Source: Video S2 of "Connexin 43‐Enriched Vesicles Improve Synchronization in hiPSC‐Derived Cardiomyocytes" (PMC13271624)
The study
The authors collect micrometre-sized vesicles from the plasma membrane of donor cells rich in the gap-junction protein connexin-43 ("Connectosomes"), add them to cardiomyocytes differentiated from human induced pluripotent stem cells, and test how this affects coupling and beating.

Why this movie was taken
It is the untreated control, labelled "No Connectosomes"; its counterpart shows vesicle-treated cells. The cells are a monolayer culture without external pacing, at day 20 of differentiation when the experiment starts. They express the calcium sensor GCaMP6f (green, brighter when calcium rises; a relative signal, not calibrated). Layout: four rows, Day 0, 2, 5 and 8 from top to bottom; left column brightfield, right column green fluorescence of the same area. The same field was relocated each day using landmarks. The original recordings were 1-minute videos at 60 frames/s; the playback speed of this compilation is not stated, and no clock or scale bar is visible.

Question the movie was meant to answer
Without treatment, how does the timing of beating and calcium signals compare between parts of the field, and does it change from day to day?

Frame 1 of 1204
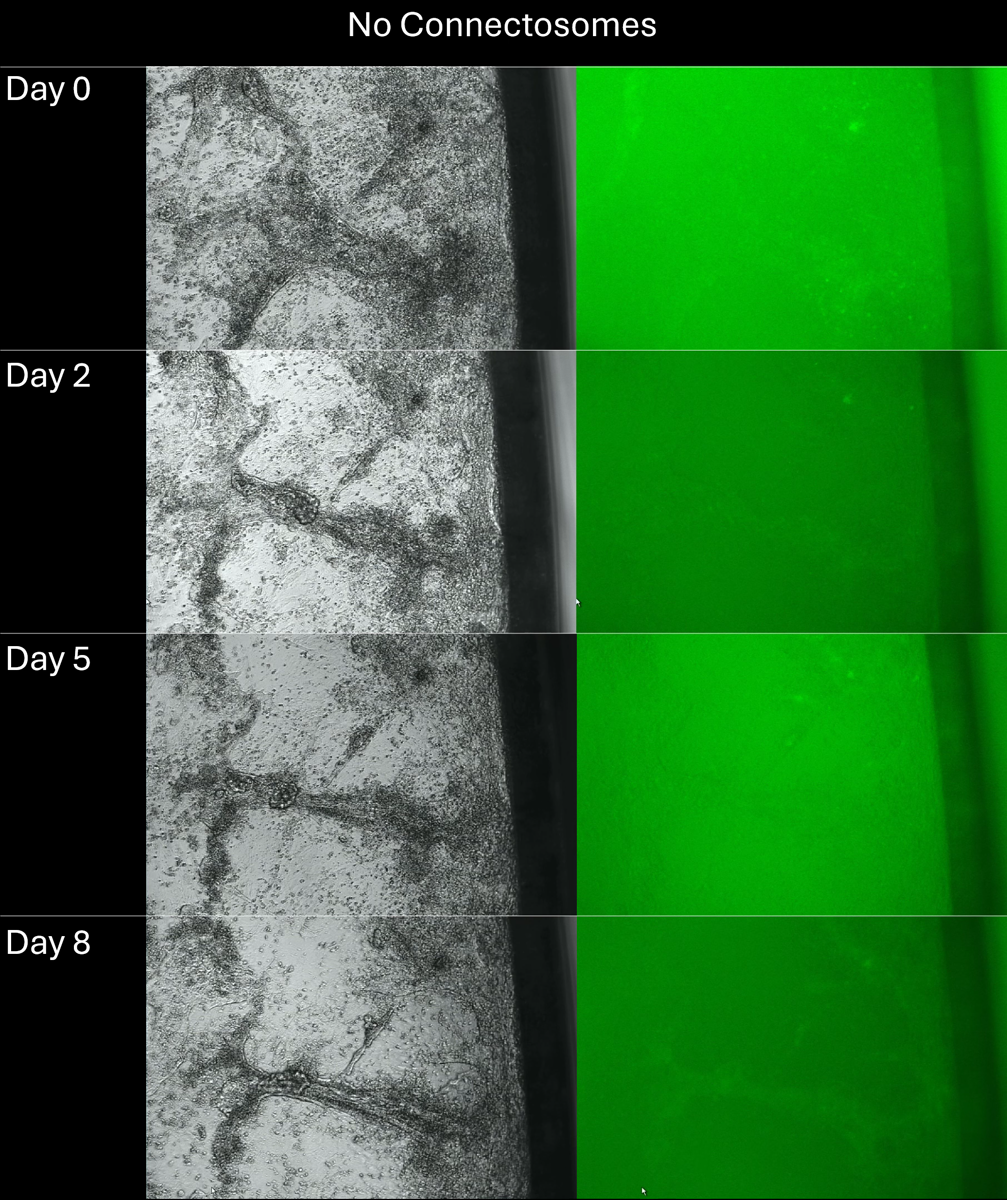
These human iPSC-derived cardiomyocytes form a self-exciting tissue: some cells depolarise spontaneously, and current passes to neighbours through gap junctions, largely connexin-43 in ventricular-type cells. Each action potential opens L-type calcium channels, the sarcoplasmic reticulum releases more calcium, and the myofilaments shorten; SERCA and Na/Ca exchange then clear the calcium. GCaMP6f reports that rise, although its slow decay outlasts the calcium itself. The untreated culture tests how well the cells' own junctions hold different regions to one rhythm over eight days.

The culture is a patchy network rather than an even sheet, with dense cell cords separating sparsely populated areas and a crowded band along the well wall. Broad cell tracts at Day 0 have become narrower, sharper cords by Day 2, and these largely persist to Day 8, probably because contractile tension compacts the tissue and pulls it off weakly attached areas. Such cords could carry excitation between regions, but continuity in brightfield does not prove electrical coupling.

GCaMP6f picks out scattered spots near the wall and, at Day 8, faintly traces the cords, which could reflect calcium level, reporter expression or thickness. The diffuse glow is mostly background, so its day-to-day differences say little about calcium. Beating and synchrony cannot be judged from one instant.

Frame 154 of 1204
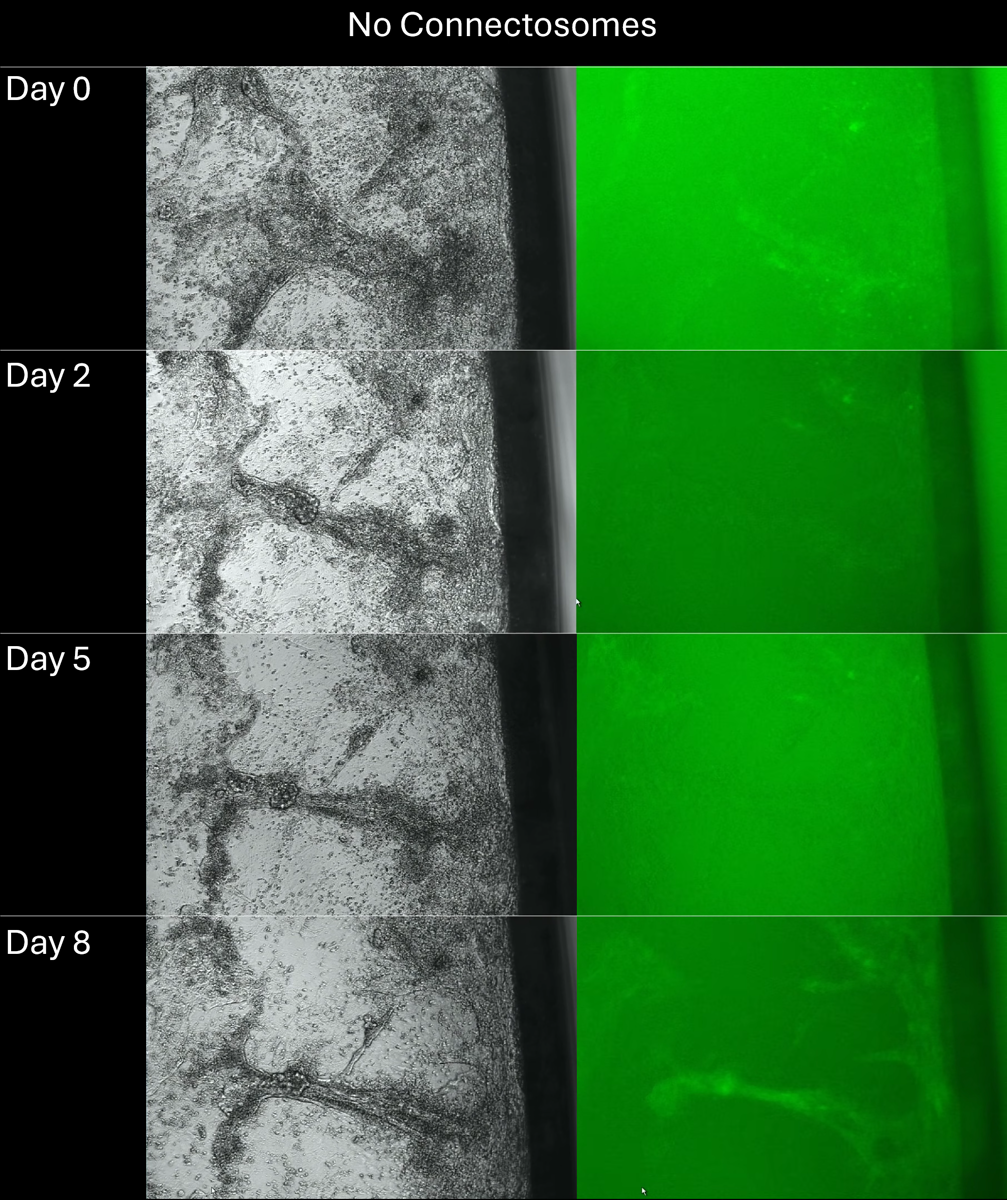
The cardiomyocytes are firing spontaneous calcium transients, but on every day different parts of the network fire at different times. At Day 8, GCaMP6f first brightens in the cell cluster far from the wall while the main cord stays dark. About 40 frames later, as that cluster fades, the upper branches and the band along the wall light up, with the cord only a few frames behind. At Day 5, near-wall cells and a small strand beside them fire three times; the cord follows the first two, the second after a longer delay, and misses the third. The distant patch fires just before the first cord beat, and again at the end without the cord. At Day 2, upper near-wall cells fire three times and the cord joins only the middle beat. The Day 0 tract fires twice, while strands far from the wall keep a different rhythm.

The Day 8 cord, wall band and branches are thus probably coupled, while the cluster either has its own pacemaker or drives them across a weak link; one beat cannot separate these. The faint Day 8 cord at the start faded before this beat, so it was at least partly the tail of an earlier transient. Timing between days means nothing, as the recordings are separate.

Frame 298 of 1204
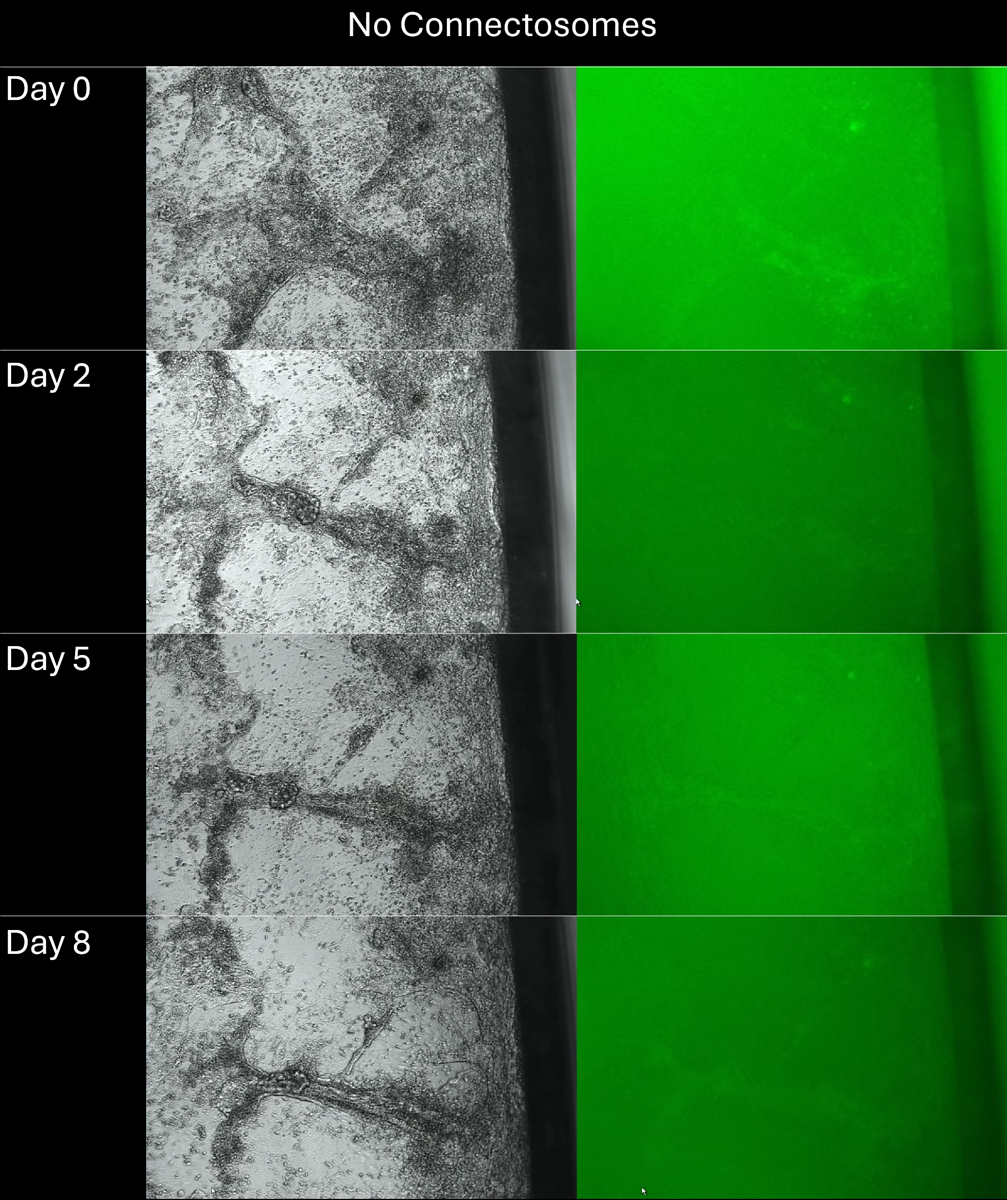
The untreated tissue keeps its own pace in each region, and at Day 5 conduction into the cord fails in a pattern. Near-wall cells and the small strand beside them fire three times, evenly spaced by about 53 frames. The cord stays dark for the first, follows the second closely and follows the third after a longer delay. The opening stretch held the same sequence, two answered beats with growing delay and then a dropped one. It resembles Wenckebach conduction, in which incompletely recovered tissue conducts later and later and then fails. The distant patch fires with the first and third near-wall beats, so it takes every second one whether or not the cord responds. At Day 2 the near-wall cells again fire with the cord once and then alone.

The Day 8 cord clears its calcium first, and the wall band and branches about 20 to 30 frames later, without a second beat. Their signal persists longer than the Day 5 cord's, perhaps because a longer pause lets the sarcoplasmic reticulum load and release more calcium, or because reporter signal is stronger; slower clearance would also fit. The Day 0 tract relaxes, then fires again at the end, but the upper near-wall cells that joined its previous beat show no clear rise.

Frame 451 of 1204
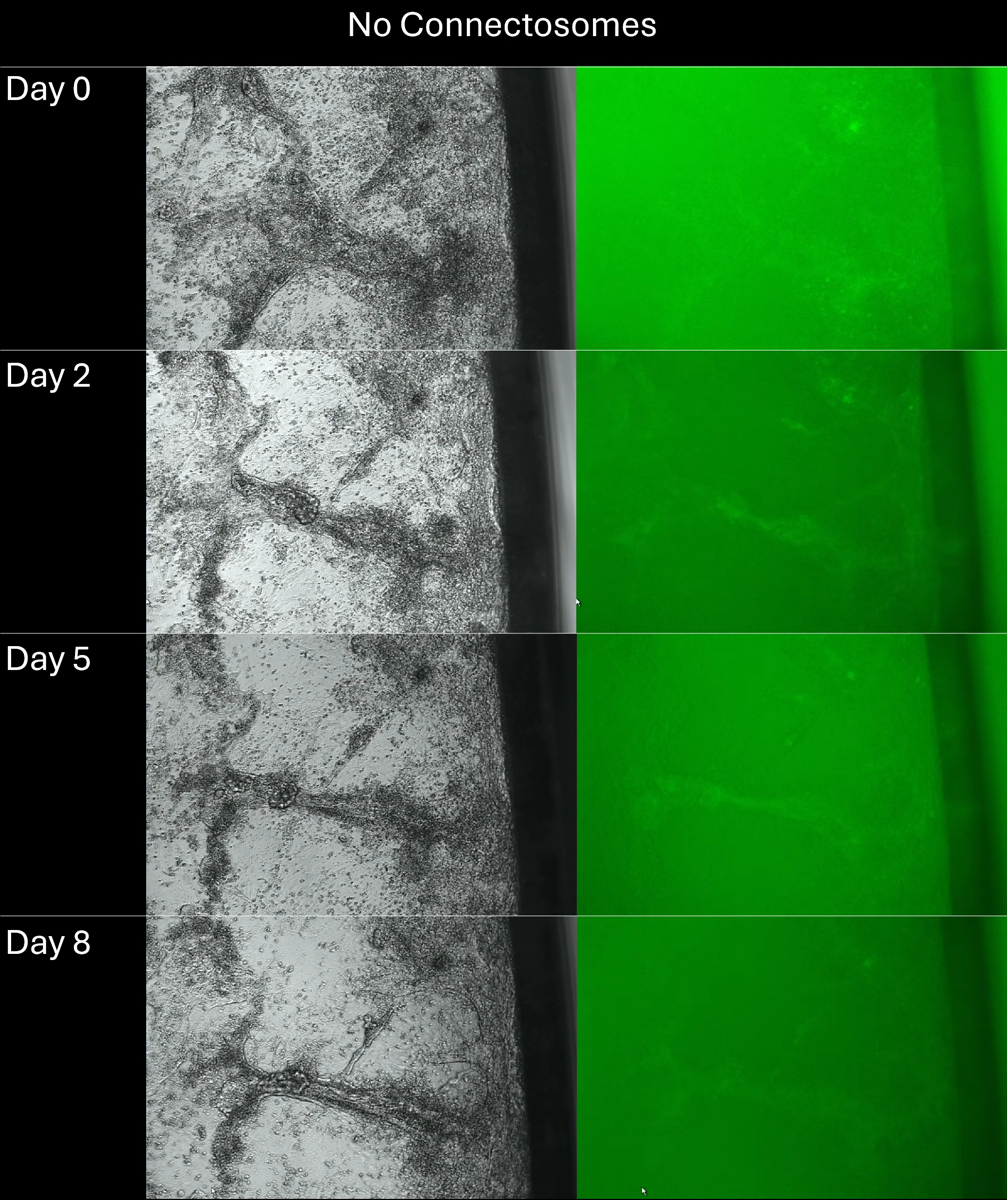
The untreated network repeats a regional firing order at Day 8. The far cluster releases calcium first while the cord is still dark. As the cluster fades, the upper branches and wall band rise, the cord follows about five frames later, and all decline almost to baseline. The lag behind the cluster is again about 40 frames, most of the cluster's own transient and far longer than the spread within the rest of the network. The first responders lie near the wall rather than at the cord's far end, so any link from the cluster probably does not run along the cord and may lie outside the field. Excitation may cross a weak link slowly, or two pacemakers with similar periods may happen to keep this order. A cluster beat without a response would favour the second.

At Day 5 the near-wall strand first fires while the cord is dark, then twice more with the cord answering each beat, the second more slowly. The distant patch fires just before the first of these cord beats. At Day 2, cord and near-wall cells twice brighten together, while strands far from the wall also fire between those beats. The Day 0 tract fires and the upper near-wall cells join within a few frames, then stay bright long after the tract has dimmed, so they clear calcium more slowly.

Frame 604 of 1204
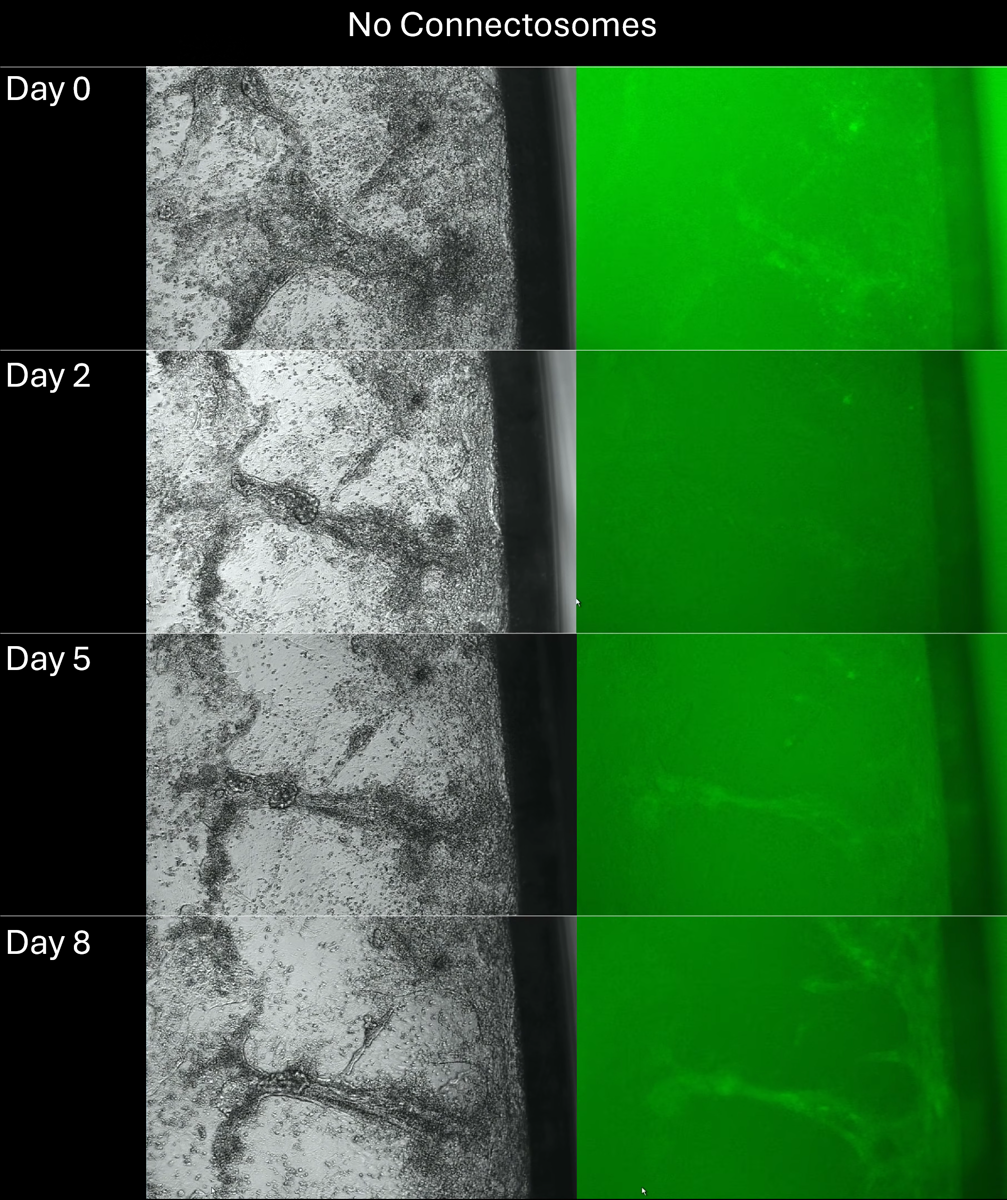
The untreated Day 8 network repeats its order once more: the far cluster raises calcium and holds it while the cord is dark, then the wall band, upper branches and cord rise nearly together as the cluster fades. The lag is again about 40 frames although the interval between beats has changed slightly. No solitary cluster beat occurs, so slow, one-to-one transmission gains ground, though two pacemakers with similar periods still fit.

At Day 5 the near-wall cells fire three times: the cord misses the first, then answers the next two with a short and a longer delay. The distant patch fires with the first and third near-wall beats, so it is bright once while the cord rests and once just before the cord rises. Patch and cord look out of step because each follows the near-wall rhythm in a different ratio, one beat in two and two in three.

At Day 2, cord and near-wall cells share one beat and both go dark, then the upper near-wall cells fire from baseline without the cord. That is a separate beat rather than slow decay, so conduction into the cord is intermittent. The Day 0 tract stays quiet until it fires at the end, while a small patch far from the wall fires alone during the pause.

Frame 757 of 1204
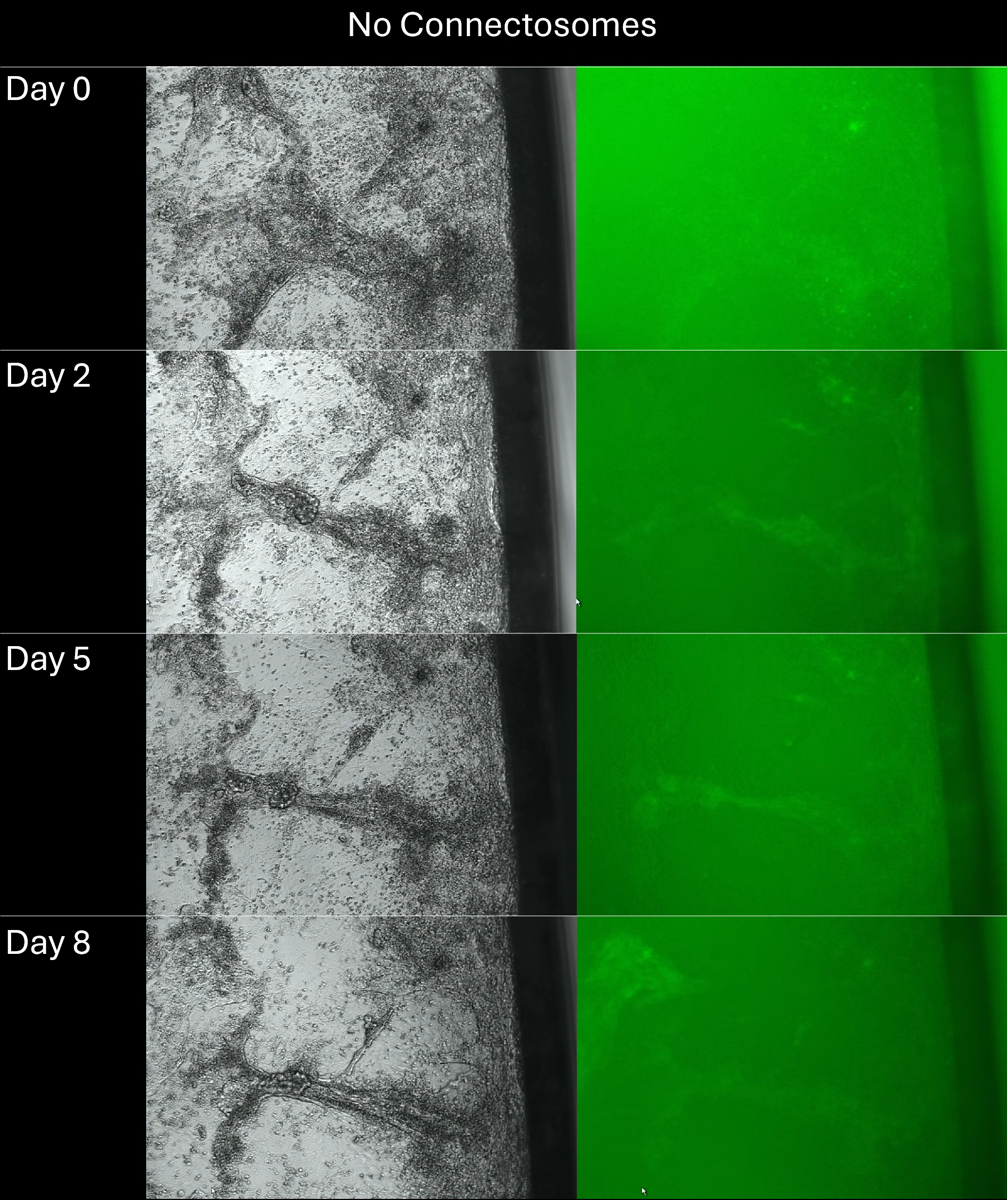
The untreated Day 8 network spends most of this interval in diastole: the cord clears its calcium first, the wall band and upper branches about 25 frames later, and all stay near baseline until the far cluster fires alone again. The cluster therefore leads from a resting network. Just before it, a tiny spot in the dense limb beyond the cord's far end fires by itself; its earlier beats came at quite different intervals from the cluster's, so it seems to keep a separate rhythm. Whether the cord answers this cluster beat, as before, will test slow transmission against two pacemakers.

At Day 5 the near-wall cells fire once alone, then twice with the cord answering, its delay again longer on the second beat. The distant patch fires slightly ahead of the first of these cord beats and overlaps it, then stays dark during the second. This matches a patch that takes every second near-wall beat. At Day 2, near-wall cells and cord brighten together twice with similar strength, the cord lagging more on the second beat, so coupling there works at least some of the time. The Day 0 tract relaxes without a new beat, while the strands far from the wall fire on their own.

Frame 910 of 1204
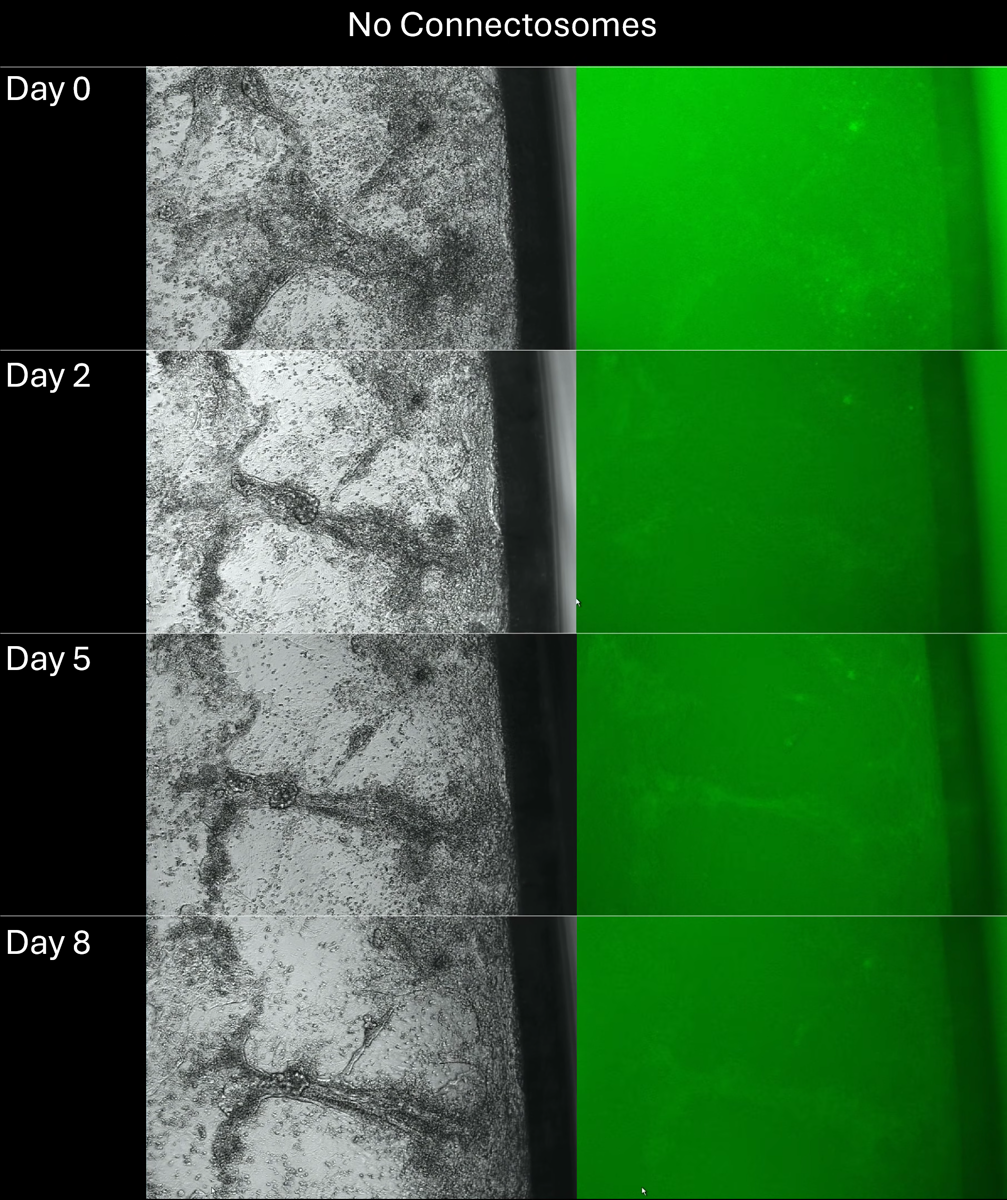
The Day 8 network answers the cluster's beat, so excitation probably does pass from one to the other. As calcium falls in the cluster, the upper branches and wall band rise, the cord follows a few frames later, and all clear to near baseline with no second beat. Over four cluster beats the lag has stayed within about 38 to 42 frames while the beat interval varied from about 205 to 217. Two independent pacemakers would be expected to drift apart, though closely matched periods could still mimic it over so few beats. A weakly coupled link, where a few cells must charge a much larger tissue, could cause such a delay; stretch from the contracting cluster is another possibility.

At Day 5 the cord's longer pause is a dropped beat: near-wall cells and the distant patch fire while it rests, then the cord follows the next two near-wall beats, the second with a longer delay and again with the patch slightly ahead. Its rhythm is grouped rather than random. The Day 2 cord and near-wall cells relax together, then the upper near-wall cells fire once more without the cord. The Day 0 tract fires once, then recovers.

